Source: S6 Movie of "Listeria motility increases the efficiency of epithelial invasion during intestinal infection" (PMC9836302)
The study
The authors image Lm on explanted mouse and human intestine and use computer simulations to ask whether bacterial motility affects how Lm meets the epithelium. Culture temperature is used to vary flagella expression: bacteria are grown at 37°C (Lm-37) or room temperature (Lm-RT).

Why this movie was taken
It is the Lm-37 condition on human tissue; a matching movie shows Lm-RT. A human ileal biopsy, luminal side up, was infected with 1x10^8 Lm-37 (EGD-GFP, green) and filmed by two-photon microscopy, in warm medium under slow flow according to the methods. Red fluorescent beads were added to control for drift; the paper also uses them to mark the mucus layer. Blue is described in the paper as epithelial autofluorescence. The caption says dark oval areas on the dim red background are villi. The bright whitish objects are not identified. Single panel, 60 frames, clock 0:00.000 to 0:24.662 (min:sec.msec), about 0.4 s per frame. Scale bar 30 µm.

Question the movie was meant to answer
Where are the green bacteria relative to the epithelium, and how, if at all, do they and the red beads move over time?

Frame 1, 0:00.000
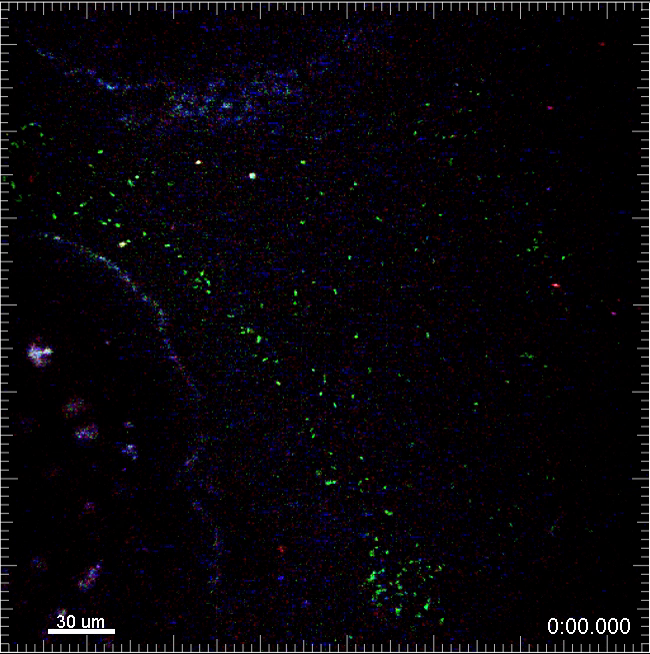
The human ileum lines its villi with a single layer of absorptive enterocytes and mucus-secreting goblet cells, and the secreted mucus hinders luminal microbes from reaching the surface. In other work, Listeria enters this epithelium when its InlA binds E-cadherin, exposed at sites such as extruding cells (PMC2869327) and goblet cells, so a bacterium must first reach the surface. Flagella could help it get there, but at 37°C the repressor MogR generally silences flagellar genes (PMC9638930). These Lm-37 should therefore swim little, leaving flow, Brownian motion and mucus to decide where they go. Beads, which cannot swim, show how much movement is passive.

At the start, one villus lies at the lower left, its dark interior bounded by a thin autofluorescent epithelial edge, and tissue with a similar edge, probably a second villus, lies above it. The GFP bacteria are in the lumen. Those at the mouth of the cleft come closest, roughly 10 to 20 µm from the lower villus shoulder, and a loose band runs on about 50 to 60 µm from its flank, ending in a dense cluster some 70 to 100 µm away. None clearly touches the edge in this plane, perhaps because mucus holds them off. A compact particle bright in every channel sits about 10 µm off the shoulder, with two more in the cleft, probably autofluorescent debris. The few beads are too sparse to outline the mucus. The whitish bodies inside the villus may be autofluorescent lamina propria cells. One frame cannot reveal motility.

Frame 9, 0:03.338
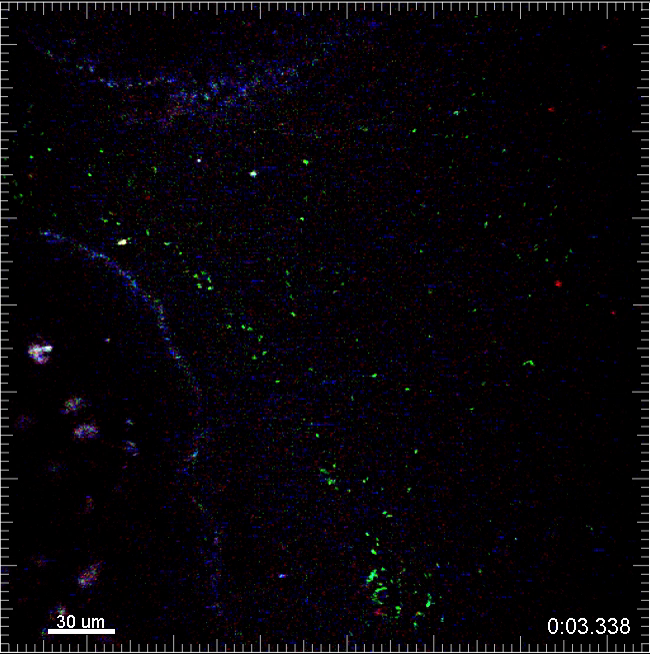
The Lm-37 bacteria are not swimming, but they do not all keep still: slow passive motion already differs with distance from the villus. Within about 45 µm of the lower villus, including the small ring off the shoulder, bacteria shift together about 1 µm in 3.3 s toward the upper villus. The whitish bodies inside the villus and the bright particles in the cleft shift the same way by 1 to 2 µm, so this is specimen drift, although the shoulder edge hardly moves. Beyond about 75 µm, most bacteria drift the opposite way, toward the side where the dense cluster lies, at roughly 0.4 to 0.7 µm/s. Motile Listeria swim near surfaces at a median of about 20 µm/s in other work (PMC10470941), so slow flow in the open lumen explains this better.

The flow is not uniform, because three beads far out in the lumen shift only about 1 µm or less. Mucus may tie some particles to the tissue, but particles at different depths could also differ.

About a third fewer bacteria are visible, including in the cleft and inside the dense cluster. They have probably left the focal plane by diffusion or a slight change in the optical section. No bacterium is seen reaching the epithelium.

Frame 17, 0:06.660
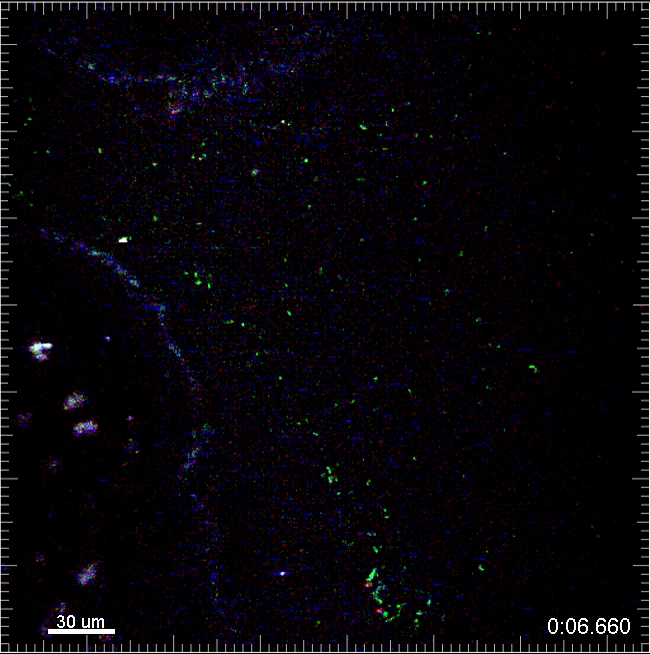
The Lm-37 bacteria are still not swimming, and the slow flow in the outer lumen continues. Several bacteria more than 110 µm from the lower villus drift the same way at about 0.5 µm/s. One conspicuous far object is a short curved chain of bacteria about 5 µm long, which travels about 3 µm in 3.3 s along with this flow. Nearer the villus, the small ring off the shoulder and the curved edge of the dense cluster keep their arrangement, though with fewer members in view.

The beads that were in the open lumen dim without travelling far sideways, so even particles that cannot swim are leaving the plane. This supports a slight change of focus as a cause of the thinning bacteria. The villus's whitish bodies again shift together by 1 to 1.5 µm, and the debris particles in the cleft follow them.

Two beads now lie at the dense cluster: one has been there throughout, and the other comes into focus almost in place. They hint that bacteria and beads are held in the same mucus, though two beads cannot prove it. The cluster is still tens of micrometres from the epithelial edge, and no bacterium is seen crossing that gap.

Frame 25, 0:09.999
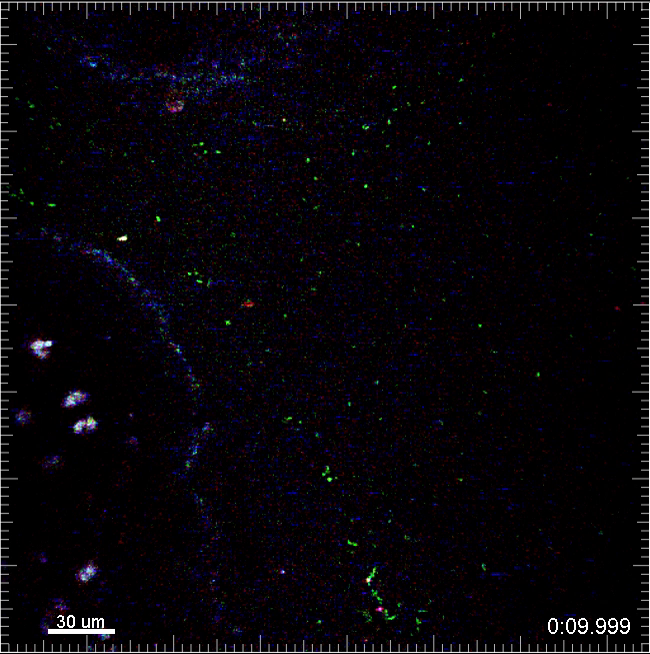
The Lm-37 bacteria still show no swimming, and the contrast between the villus-side zone and the open lumen sharpens. Beyond about 75 µm from the lower villus, bacteria drift in one shared direction at 0.7 to 1 µm/s, whereas those within about 75 µm average 0.1 to 0.2 µm/s the other way, like the tissue. This is what flow sliding past a slower, perhaps mucus-filled zone would produce. The far chain of bacteria moves about 3.5 µm with the flow and shortens from about 5 to 2 µm, probably because it turns end-on to the plane.

A bead about 35 µm from the villus shoulder brightens from barely visible and then keeps its place to within about 1 µm for over 2 s. It probably came into focus vertically, without being carried sideways. Fainter bodies inside the villus sharpen too, and the tissue shifts about 1 µm, so slight focal or tissue drift fits better than bacterial behaviour. A 1 µm bead in water would be expected to wander roughly 2 µm in that time, so mucus may be restraining it, though bead size is unknown here.

The bacterial ring off the shoulder and the left arm of the dense cluster persist, the latter with its two beads. A rounded, cell-sized body on the luminal side of the upper villus becomes clearer, possibly a shed cell, but no bacterium is seen attaching to it or reaching either epithelial edge.

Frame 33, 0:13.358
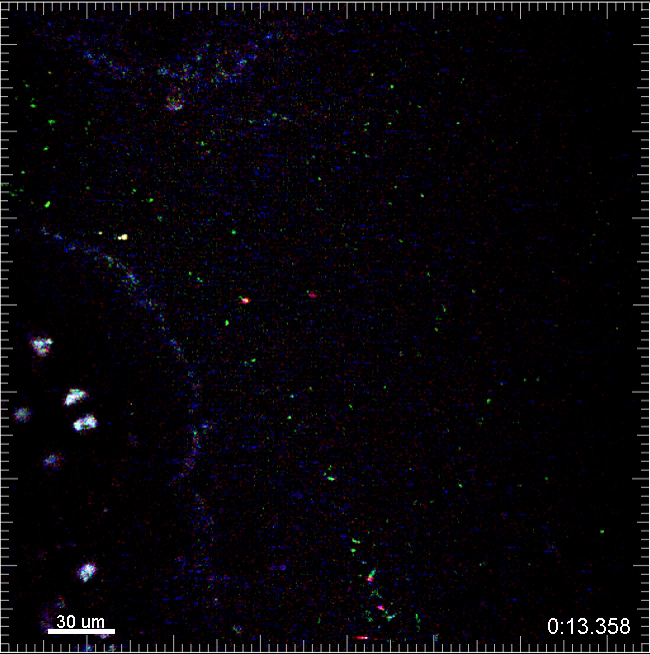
The Lm-37 bacteria remain non-swimming, and newly visible ones near the villus behave like passive particles. One about 20 µm off the villus shoulder keeps its place to within 1 µm throughout, and another that comes into view beyond the shoulder then stays put for about 2 s. A swimmer would have travelled many micrometres. The few trackable bacteria in the outer lumen still drift at about 0.7 µm/s in the direction of the earlier flow, although the far chain has slowed and fades from focus.

The bead off the shoulder creeps roughly 2 µm in 3.4 s, partly with the tissue, whose whitish bodies shift up to 1 µm. A second bead appears about 30 µm deeper in the lumen and so far stays nearly still. Such restraint fits mucus.

Bacterial groups off both villi and in the dense cluster thin, while others appear in the cleft. Together with the changing outline of the upper villus, whose edge recedes while the lower shoulder hardly moves, this exchange suggests a slowly shifting optical section, although vertical diffusion may contribute. No bacterium visibly crosses to the epithelium.

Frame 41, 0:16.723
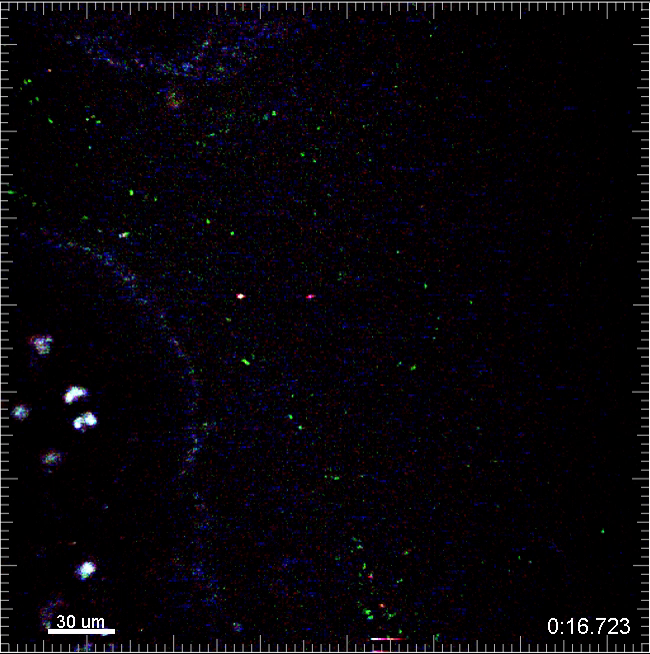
The Lm-37 bacteria show no active swimming, but those in the outer lumen now move more than the non-swimming beads nearer the villus. One bacterium over 110 µm from the lower villus travels about 5 µm in 3.3 s, and another roughly 100 µm away also drifts, both in the direction of the earlier flow. Their steady, shared direction fits flow. The far chain has left the plane. A different lone bacterium, about 75 µm from where the chain was, stays nearly still, so the flow does not reach everything in view equally.

Closer in, a bacterium about 50 µm off the villus shoulder stays within about 1 µm for 3.4 s. Two bacteria above the shoulder separate by only a few micrometres, as Brownian motion would allow. The bead off the shoulder creeps steadily about 3 µm, mostly along the villus toward the upper one and only about 1 µm closer to the edge. Its deeper neighbour moves about 1 µm the opposite way along the villus. The tissue's bright bodies shift about 1 µm, so tissue drift explains only part of the first bead's movement. Yielding mucus or local flow could account for the rest.

Bacteria persist in the cleft and in the dense cluster, where two beads dim, probably leaving focus. The stretched bead signal beneath the cluster lies at the image border and is not reliable evidence of movement. No bacterium is seen reaching the epithelium.

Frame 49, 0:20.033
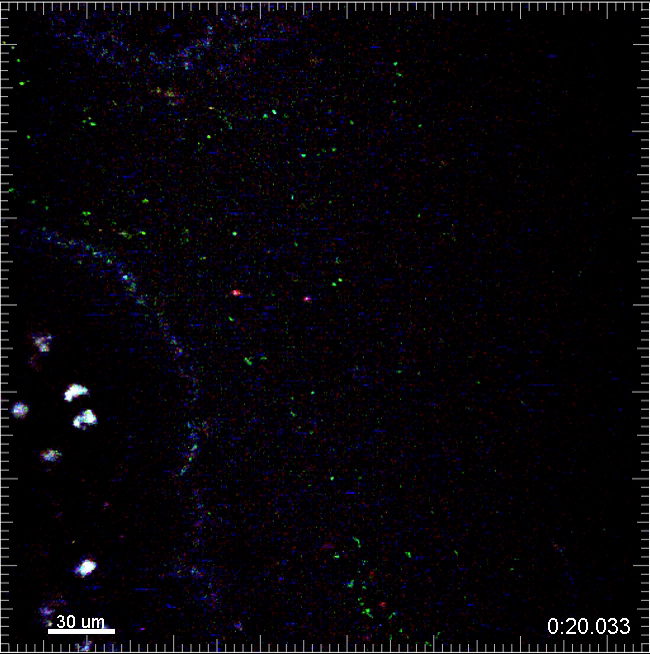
The Lm-37 bacteria still show no swimming, and flow that changes with distance from the villus now explains much of what moves. The two beads go opposite ways along the lower villus. The nearer one, about 36 µm out, moves about 2.4 µm toward the upper villus, and the deeper one, over 60 µm out, moves about 2 µm the other way. Each ends 1 to 2 µm closer to the villus. Bacteria beyond the deeper bead drift the same way along the villus as it does, at roughly 0.7 to 1 µm/s, while one near the inner bead shifts only about 1 µm. The tissue's bright bodies shift about 1 µm toward the upper villus, as the inner bead does but less. Such shear fits open lumen fluid sliding past a slower layer, probably mucus, at the surface.

Above the shoulder, a bright bacterium holds its place for about 3 s and then fades while a separate one, about 7 µm away, stays visible. This is a loss from focus, not a dash. The debris particle closest to the shoulder also dims in place. The possible shed cell flattens and dims, again suggesting a shifting plane.

The nearest bacteria lie roughly 10 to 15 µm from the shoulder edge, no closer than at the start. A bright spot on that edge mixes GFP-channel signal with autofluorescence, so it may be tissue, and no bacterium is seen travelling to it.

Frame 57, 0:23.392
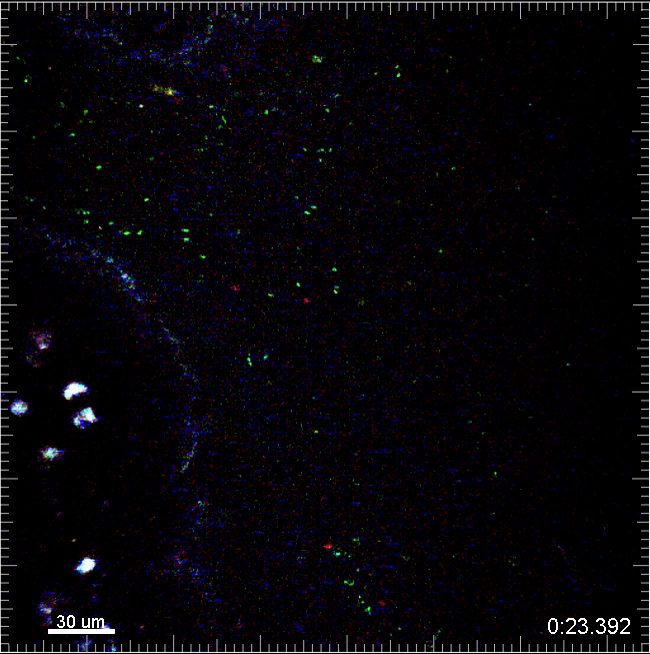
The Lm-37 bacteria continue to move only as their surroundings do, with those around and beyond the deeper bead carried slowly along the lower villus. Several of them shift 2 to 4 µm in about 3 s in the same direction, roughly 0.6 to 1.2 µm/s, much too slow and too uniform for swimming. The deeper bead moves less than 1 µm, so the edge of this flow is patchy. The bead nearer the villus moves about 2 µm toward the upper villus, roughly half of it shared with a 1 µm tissue shift, and it does not come closer to the epithelium. Both beads dim as another bead sharpens beside the dense cluster without moving sideways, so the focal plane is probably still shifting.

Bacteria nearer the villus keep their places. A rod-like signal off the villus flank, either one bacterium or a close pair, holds to about 1 µm, as do a pair that comes into view about 30 µm off the shoulder and a bacterium between the two beads. Cluster members also hardly move.

The mixed-signal spot on the shoulder edge stays with the edge, supporting a tissue origin. Bacteria remain in the lumen, and none is seen reaching the epithelium, although one plane cannot exclude vertical contact.

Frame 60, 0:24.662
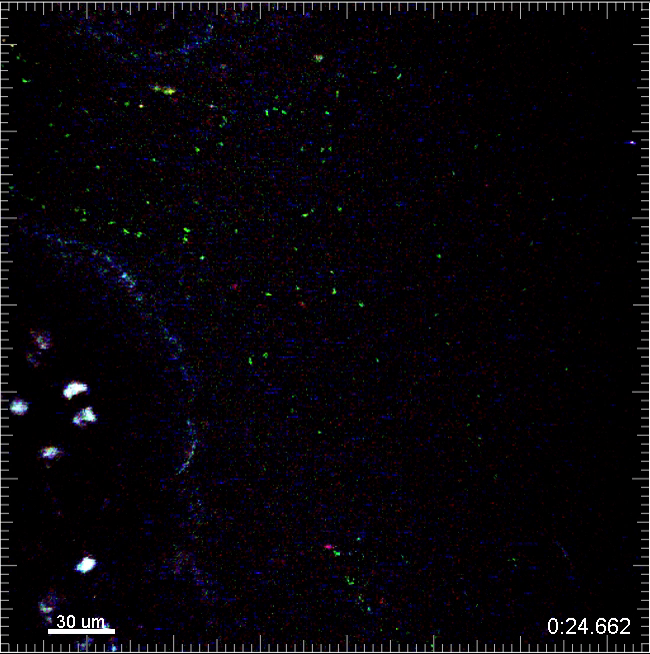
The Lm-37 bacteria end the movie still in the lumen and still not swimming. The pair above the villus shoulder and the rod-like signal off its flank keep their places to within about 1 µm, and the group around the beads shifts no more than about 1.5 µm. A flagellated swimmer would be expected to cover more than 10 µm in these 1.3 s. One bacterium beyond the deeper bead brightens almost in place, so it probably came into focus.

The deeper bead moves another 2 µm or so, partly toward the villus and partly the way nearby bacteria have been drifting, while the nearer one stays within 1 µm. The deeper bead is dim by now, so its last step is uncertain, but slow local flow would account for it.

Over 25 s, bacteria and beads both behave as passive particles. Close to the villus they mostly shift with the tissue or creep, probably slowed by mucus, and farther out many bacteria are carried slowly along it. No bacterium is seen reaching the epithelium. Low flagella expression would explain the lack of swimming, but flagella are not imaged, so the Lm-RT movie is the necessary comparison.

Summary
Mucus over the ileal epithelium normally hinders luminal microbes, and Listeria must reach exposed E-cadherin before InlA can act. At 37°C, MogR generally represses flagella, so these Lm-37 should travel passively. At 0:00, the GFP bacteria lie in the lumen, the nearest about 10 to 20 µm off the lower villus shoulder, with a loose band leading to a dense cluster 70 to 100 µm from its flank. Two passive behaviours then run side by side. Within about 45 µm of the villus, bacteria shift slowly with the tissue. Beyond about 75 µm, many drift steadily the other way along the villus, at about 0.4 to 0.7 µm/s early and 0.7 to 1 µm/s or more later. From about 0:13, two beads off the shoulder part in the same way, the inner one toward the upper villus and the deeper one with the outer flow.

Bodies inside the lower villus drift steadily by 5 to 8 µm over the movie, and debris and beads held near the tissue follow them. Meanwhile the visible outlines of both villi shrink or recede and bacteria thin by about half, so the optical section is probably shifting too. No bacterium swims or is seen reaching the epithelium. Slow flow past a mucus-slowed zone, specimen drift and Brownian motion can explain all the movement.

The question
The movie answers this partly. Lm-37 stay in the lumen, the nearest about 10 to 15 µm from the lower villus both at the start and at 0:20.033, many much farther off. Neither they nor the beads make fast, directed runs. Outer bacteria do move in one direction, but slowly and together, as flow would carry them. Those near the villus move little beyond tissue drift. Over 1.7 s, trackable Lm-37 shift about 1.1 µm, whereas trackable Lm-RT in the matching human-tissue movie shift at least 2 to 3 µm, and faster ones escape tracking. The location and absence of swimming are clear for bacteria that stay in focus. Vertical contact, the mucus boundary and the cause of immobility are not shown, and flagella are not imaged.

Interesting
1. A slow layer may coat the villus. Bacteria change direction of drift somewhere between about 45 and 75 µm from the lower villus, and the two shoulder beads straddle this zone. Mucus or an unstirred layer could shelter the inner bacteria from flow. Three early beads far out in the lumen did not follow the flow, so the boundary is uneven or varies with depth. Confidence is moderate for the shear, low for mucus. Test: stain mucus, track many beads in a volume, and repeat after mucolysis or with flow stopped.

2. Mucus may restrain particles unevenly. Two beads at the dense cluster move with the nearest tissue bodies and jitter much less than a free 1 µm bead should, and debris near the shoulder hardly jitters at all. The shoulder beads jitter more and move relative to tissue. In pig jejunum, even 500 nm beads diffuse at only 0.10 to 0.16 µm²/s in mucus (PMC6879640). Bead size here is unknown. Confidence is moderate to low. Test: the same bead tracking with beads of known size.

3. A possible shed cell lies off the upper villus. At 0:24.662 its site carries GFP-channel and red signal, while the epithelial edge has receded. It could be a shed cell carrying bacteria, or autofluorescent debris. Confidence is low. Test: z-stacks with E-cadherin and caspase-3 staining, plus uninfected tissue.

4. The cleft widens by about 10 µm as the upper edge recedes and the lower shoulder stays nearly fixed. The lower flank also recedes about 9 µm and debris drifts with the tissue, so a changing optical section is more likely than villus contraction, which would not be expected to move luminal debris with the tissue so steadily. Confidence is moderate to low. Test: fast volumetric imaging with and without a smooth-muscle relaxant.

